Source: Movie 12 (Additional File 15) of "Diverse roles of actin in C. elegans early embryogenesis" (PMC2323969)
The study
The authors use RNAi and live imaging in early Caenorhabditis elegans embryos to study what actin does, how filamentous actin (F-actin) is arranged at the cell cortex over time, and how polarity proteins and actin regulators affect it.

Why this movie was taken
It is one of a set in which a single gene is depleted by RNAi in the same marker strain, for comparison with an untreated embryo. Here the target is nmy-2, which encodes the heavy chain of a non-muscle myosin II motor; the depletion analysed in the paper is partial (weak). The embryo expresses GFP::MOE (green), GFP fused to the F-actin-binding domain of Drosophila Moesin, which decorates actin filaments. Single panel, spinning-disk confocal, 63x objective. According to the methods, each image is a maximum projection of a 7-step stack (1 µm steps) at the cortex, taken every 10 s. No clock or scale bar is visible in the frames supplied, and which end is anterior is not marked.

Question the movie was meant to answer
When this myosin is partially depleted, how is F-actin organised and distributed at the cortex over time, and how does the embryo divide?

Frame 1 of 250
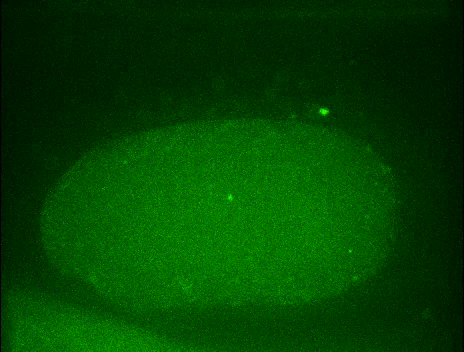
This is a one-cell C. elegans embryo, whose shape and polarity depend on a thin contractile cortex under the plasma membrane, made of actin filaments crosslinked and pulled by the non-muscle myosin II NMY-2. In untreated zygotes, after meiosis, that cortex ruffles over its whole surface. A cue from the sperm centrosome then locally relaxes it, and actomyosin flows toward the future anterior, carrying PAR proteins with it and producing a transient pseudocleavage furrow. Later, actomyosin gathers into the ring that cleaves the egg unequally. Partial loss of NMY-2 asks which steps need strong motor force: filament assembly itself, or its organisation into foci, an anterior cap and a furrow.

At this moment the cortex carries little organised F-actin. GFP::MOE is spread almost evenly through the egg, probably as an unbound cytoplasmic pool, with only a few small puncta and faint patches near the margin. The outline is a smooth oval without ruffles, furrow or actin-rich cap, so neither end can yet be called anterior. This fits a very early zygote, perhaps in or just after meiosis, but weak contractility could also explain the smoothness. The bright spot just outside the surface might be a polar body, though a single frame cannot establish that.

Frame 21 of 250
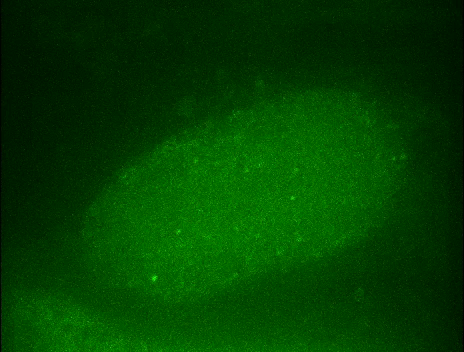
The zygote is still assembling F-actin in small, scattered pieces rather than as a contractile network. Over about 200 s, GFP::MOE puncta become somewhat more numerous and the margin more grainy, so filaments are probably nucleating at the cortex despite reduced NMY-2. Most puncta occupy different places from one moment to the next, and some look elongated or clustered. This suggests short-lived or moving actin assemblies, possibly driven by polymerisation rather than myosin.

The patches show no sustained bias toward either end, and the surface forms no deep ruffles or furrow. There is therefore no sign yet of polarising flow, which fits either a stage before symmetry breaking or weak contractility. The whole egg tilts as a unit, mostly in the second half of the interval, which is drift or rolling rather than cortical flow. The bright external spot has already faded within about 60 s, before most of this tilt, while two faint specks beside it remain. It may have been a brief actin structure on a polar body or on debris, and its identity remains unproven.

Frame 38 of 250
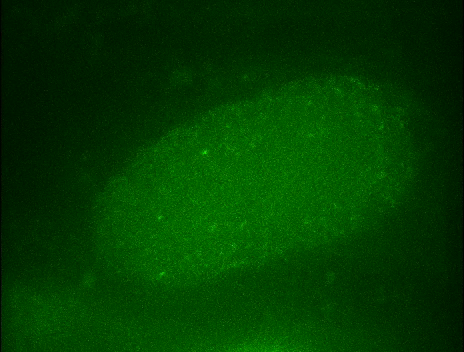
The zygote's cortical F-actin is turning over rapidly while only slowly becoming more abundant. Over about 170 s the GFP::MOE puncta keep appearing in new arrangements, and the cortical pattern is largely replaced within about 30 s. Small actin clusters therefore probably form and disassemble, or move, on that timescale. Their number stays roughly level for the first 100 s or so, then rises by about half toward the end of the interval, although a slight change in focal depth could also alter how many are seen. A few stronger foci flash up among them and are soon lost.

The gain is about equal at the two ends. Either end can briefly carry more puncta in a single frame, but no lead is held, so there is no early anterior cap. The outline stays smooth, without ruffles or a furrow. Contractility still appears weak or not yet engaged; in this embryo alone these two cannot be separated.

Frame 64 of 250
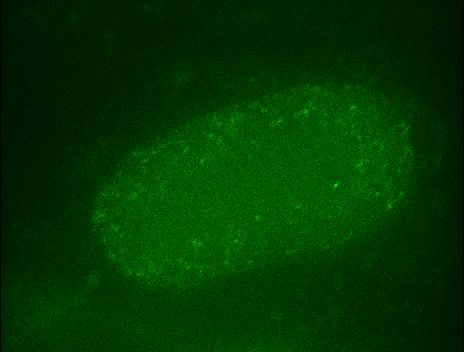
The zygote is now building more F-actin around its cortex, in small clusters that stay separate. Over about 260 s, GFP::MOE clusters roughly triple in number and come to ring most of the margin. They multiply at both ends together, with only a modest, temporary excess at the blunter end. This gain persists, so assembly is probably outpacing disassembly, perhaps as the egg leaves meiosis and its cortex matures. The clear centre may simply mean that the optical stack lies beneath the cortex there, not that actin has been cleared.

One intense focus behaves differently from the clusters: it brightens on one flank, elongates, shifts by several per cent of the egg's length and is gone after about 60 s. It resembles the actin comets filmed in this GFP::MOE strain, in which polymerising actin probably pushes a small cargo.

The clusters neither merge into large foci nor visibly stream toward one end, and no deep furrow forms. In the untreated embryo of this series, comparable clusters fill one half of the egg as a cap. Partial NMY-2 loss thus leaves actin assembly possible, while weak motor force could explain the even spread.

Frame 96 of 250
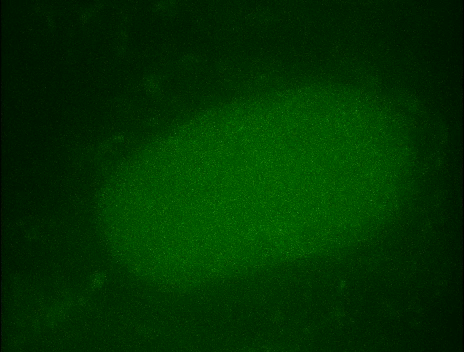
The zygote loses its separate F-actin clusters quickly, so net assembly at the cortex appears to have given way to disassembly. GFP::MOE clusters still ring much of the margin for about the first 170 s, with changing arrangements. Over the next 80 s or so they fall from dozens to almost none at both ends, leaving an even, probably cytoplasmic, signal. The margin also softens, but the egg's outline keeps its size meanwhile and isolated foci stay sharp, so a focus shift is unlikely to explain the whole loss.

During the decline an intense focus near the narrower end stretches into a short curved rod and travels about a tenth of the egg's length in 60 s. Two more appear farther in, shift and vanish within about 30 s. Their shape and movement match the actin comets filmed in this strain, so they are probably polymerisation-driven rather than clusters gathered by residual NMY-2.

The margin dents only slightly on one side, with no deep furrow, and no anterior cap is left behind. In the untreated embryo of this series, an F-actin cap over one half outlasts the pseudocleavage furrow and fades only as cytokinesis begins. The dispersal here may be the same cell-cycle change without the asymmetry, though the stage is unproven.

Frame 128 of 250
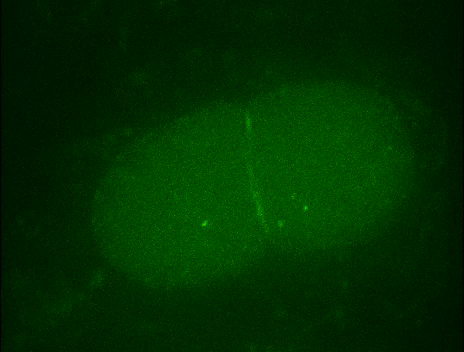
The zygote is dividing, so the NMY-2 that remains is evidently enough to form and constrict a furrow. For the first 210 s or so the cortex stays quiet, with only isolated GFP::MOE puncta in changing places. F-actin then gathers on one side of the egg's middle and soon on the opposite side, where the margin begins to dent. Within about 50 s more, a thin F-actin line spans almost the whole width between them. Spindle signals probably activate RhoA there, driving formin-based actin assembly and residual myosin contraction. The line is probably the new boundary between daughters, though it does not prove that they have separated.

The furrow lies at mid-length and splits the egg's visible area about 51:49, whereas the untreated embryo of this series gives about 59:41. With no anterior cap seen beforehand, this suggests weak flow and weakened polarity. Reduced spindle pulling can also equalise this division with polarity intact [PMC7972452], and tilt could distort the sizes. Division also supports reading the earlier loss of clusters as a cell-cycle change, although here the cortex stayed bare for some 5 min before furrowing, much longer than in the untreated embryo.

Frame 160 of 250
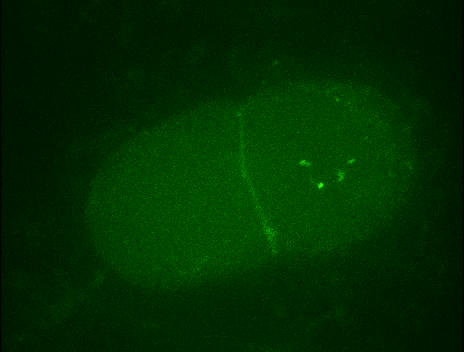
The embryo keeps its division: the F-actin boundary between the two cells persists for about 320 s without regressing, which supports completed cytokinesis despite reduced NMY-2, though a dye or membrane marker would be needed to prove separation. From about 80 s into the interval a faint F-actin arc runs from the boundary across the narrower-end cell. It shortens to a stub and is nearly gone by the end. The boundary bows toward that cell and kinks exactly where the strand joins it, and the bow eases as the strand disappears. The strand is therefore probably under tension and pulling on the contact, though unequal pressure in the two cells could contribute. It may be a membrane fold or brief ectopic contraction, but it does not divide the cell.

Short-lived, moving GFP::MOE foci appear first mainly in the blunter-end cell, then in its neighbour, and become scarce midway. Late on, clusters brighten at the contact's edges and several strong foci form in the blunter-end cell, while its neighbour briefly holds one. In the untreated embryo of this series cortical F-actin also builds up first in AB, so the cells may be slightly out of step in the next cycle, but this alone does not establish AB and P1 identities.

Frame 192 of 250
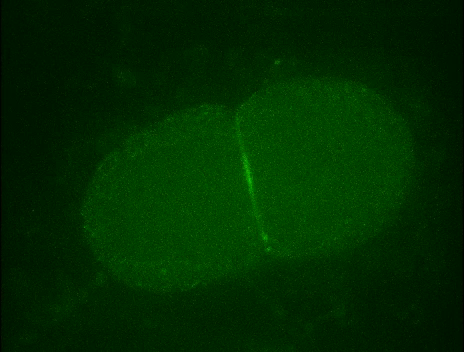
The two daughters are consolidating their contact and seem to be rounding up, while F-actin gathers along the shared boundary and intense foci die away. Over about 320 s the boundary loses most of its bow toward the narrower-end cell, so pressure or cortical tension in the two cells has probably become better matched. A notch deepens at one end of the contact as the cells bulge, perhaps because their cortices stiffen toward mitosis, although NMY-2 is reduced.

GFP::MOE first brightens along the boundary, then concentrates in its middle stretch as the edge cluster shrinks. This may be actin assembly at the paired cortices, possibly supported by cadherin adhesion, though a tilted contact could exaggerate it. The contact also brightens in the untreated two-cell embryo of this series, so it does not depend on full NMY-2.

The blunter-end cell keeps making strong, moving foci, some drawn out into short rods, for about 190 s before they stop. Weaker foci appear in its neighbour twice meanwhile, and fine puncta line both margins, lasting longest in the narrower-end cell. So the burst was stronger but not exclusive in the blunter-end cell, and a modest cell-cycle lag remains possible.

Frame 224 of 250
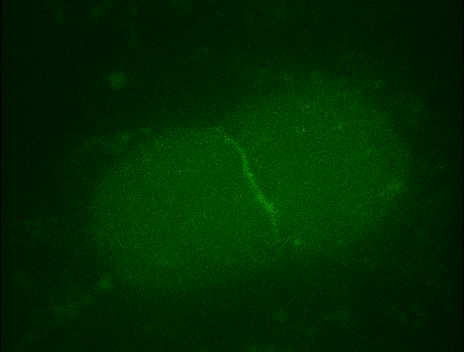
The two cells now shift against each other along their contact, which persists without regressing but skews and bends. GFP::MOE in its middle first spreads into a broad band over about 160 s, then narrows again, so part of the earlier concentration may reflect how edge-on the contact lay. A real gain of cortical actin is also possible, because the untreated embryo of this series shows a similar broad band at this contact shortly before AB divides.

In the last 100 s or so the contact tilts by about 10 degrees and takes an S shape, its notched end moving toward the narrower-end cell. Elongating spindles or unequal cortical tension could push the cells askew as they near their next division. About 40 s before the end the focal plane jumps, shrinking the visible outline in one step, so part of the bend may be the contact seen at another depth; the tilt, however, had already begun. No clear new furrow is visible in either cell.

The fine marginal puncta fade, probably through cortical disassembly and partly through defocus. Each cell still forms intense foci early on, and the narrower-end cell makes more later; each lasts only some tens of seconds. Local actin bursts therefore continue without building a lasting network.

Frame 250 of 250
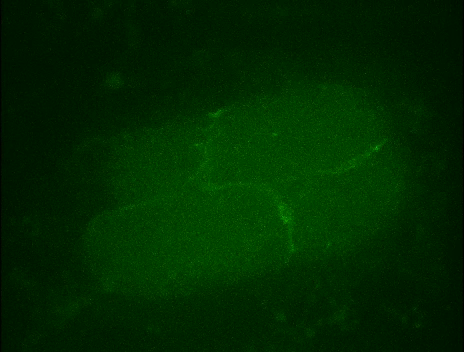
Both cells enter a second division and head toward a four-cell embryo, so the residual NMY-2 can drive further furrows. The blunter-end cell indents at its outer pole within about 70 s, and a GFP::MOE line then grows inward from there toward the old contact. Its neighbour follows roughly 90–130 s later, with a fainter line and a notch at its own outer pole. Neither line proves complete separation.

Both furrows run roughly along the egg's long axis, implying that both spindles lay across it. In the untreated embryo of this series only AB divides this way, while P1 cleaves across the long axis and some 3 min later. The paired orientation and shorter lag therefore strengthen the case for weakened polarity, although the lag itself hints that some asymmetry, or simple variation, remains.

The old contact bends into a step as diagonal daughters press together, so the earlier skew probably reflected approaching division more than rolling.

In the first-furrowing cell, intense foci move about and stretch into rods for some 200 s, one passing from beside the old contact toward the outer flank; where two meet they look briefly branched, and then almost all vanish. They resemble the actin comets filmed in this strain, so they are probably cargo pushed by actin polymerisation rather than part of the furrow.

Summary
Actin filaments and NMY-2 normally form a contractile cortex that ruffles, flows anteriorly and later closes the cleavage furrow. At 10 s per frame, this zygote spent its first 6 min making scattered, short-lived F-actin clusters in a smooth, unruffled cortex. From about 6 to 13 min, clusters multiplied at both ends together and ringed most of the margin without visibly coalescing or streaming to one end. By about 15 min they were gone, probably through a cell-cycle change, though defocus may contribute.

F-actin then gathered at mid-length, and by about 21 min a line spanned the egg between two cells of nearly equal size. The boundary persisted, with GFP::MOE often concentrated along it, while intense moving foci, probably actin comets, came and went in both cells. In the last 3.5 min or so, both cells formed furrows roughly along the egg's long axis, separated by about 90–130 s, and the old contact bent into a step. The remaining NMY-2 therefore supported furrowing, while large-scale cortical organisation appeared weak.

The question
The movie answers the question largely. F-actin still assembles, but as small clusters spread evenly over both ends (frames 38–64), without an evident anterior cap, pseudocleavage furrow or sustained flow. The untreated embryo of the same series shows a deep pseudocleavage furrow and an F-actin cap over one half that lasts until cytokinesis. F-actin later concentrates at the furrow and cell contact (frames 128–192). The first division splits the visible area about 51:49 (frame 128), against about 59:41 in the untreated embryo. Both daughters then furrow along the egg's long axis (frame 250), as only AB does in the untreated embryo, and with a shorter lag. All of this is consistent with weakened polarity.

Polarity itself is not shown: the anterior is unmarked, no PAR marker is present, and the comparison is one embryo with one. Equal division can also follow from weak spindle pulling. Tilt, focus shifts and fading fluorescence limit comparisons of F-actin amount, and 10 s spacing could hide weak flow. Completion of the second divisions is not shown.

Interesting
Intense F-actin foci move, stretch into rods and vanish within tens of seconds to minutes, in the zygote (frames 64–96) and in both daughters (frames 160–250). They resemble the actin comets filmed in this strain without a stated RNAi, so they probably need polymerisation more than NMY-2. I am confident of the movement but unsure of the cargo. Imaging GFP::MOE with endosome markers, and depleting Arp2/3, would test this.

An F-actin arc crossed one daughter after the first division, and the boundary kinked where it joined, then straightened as it went (frame 160). It may be a tense cortical or membrane strand pulling on the contact. The coincidence is clear, the force a guess. Cutting the strand with a laser would decide.

The second furrows displaced the daughters diagonally, stepping the old contact (frame 250). Confinement by the eggshell or chiral cortical flow, which reorients dividing AB-lineage cells [PMC7394549], could do this. The step is clear, its cause a guess. Scoring handedness in many embryos, and removing the shell, would test both.

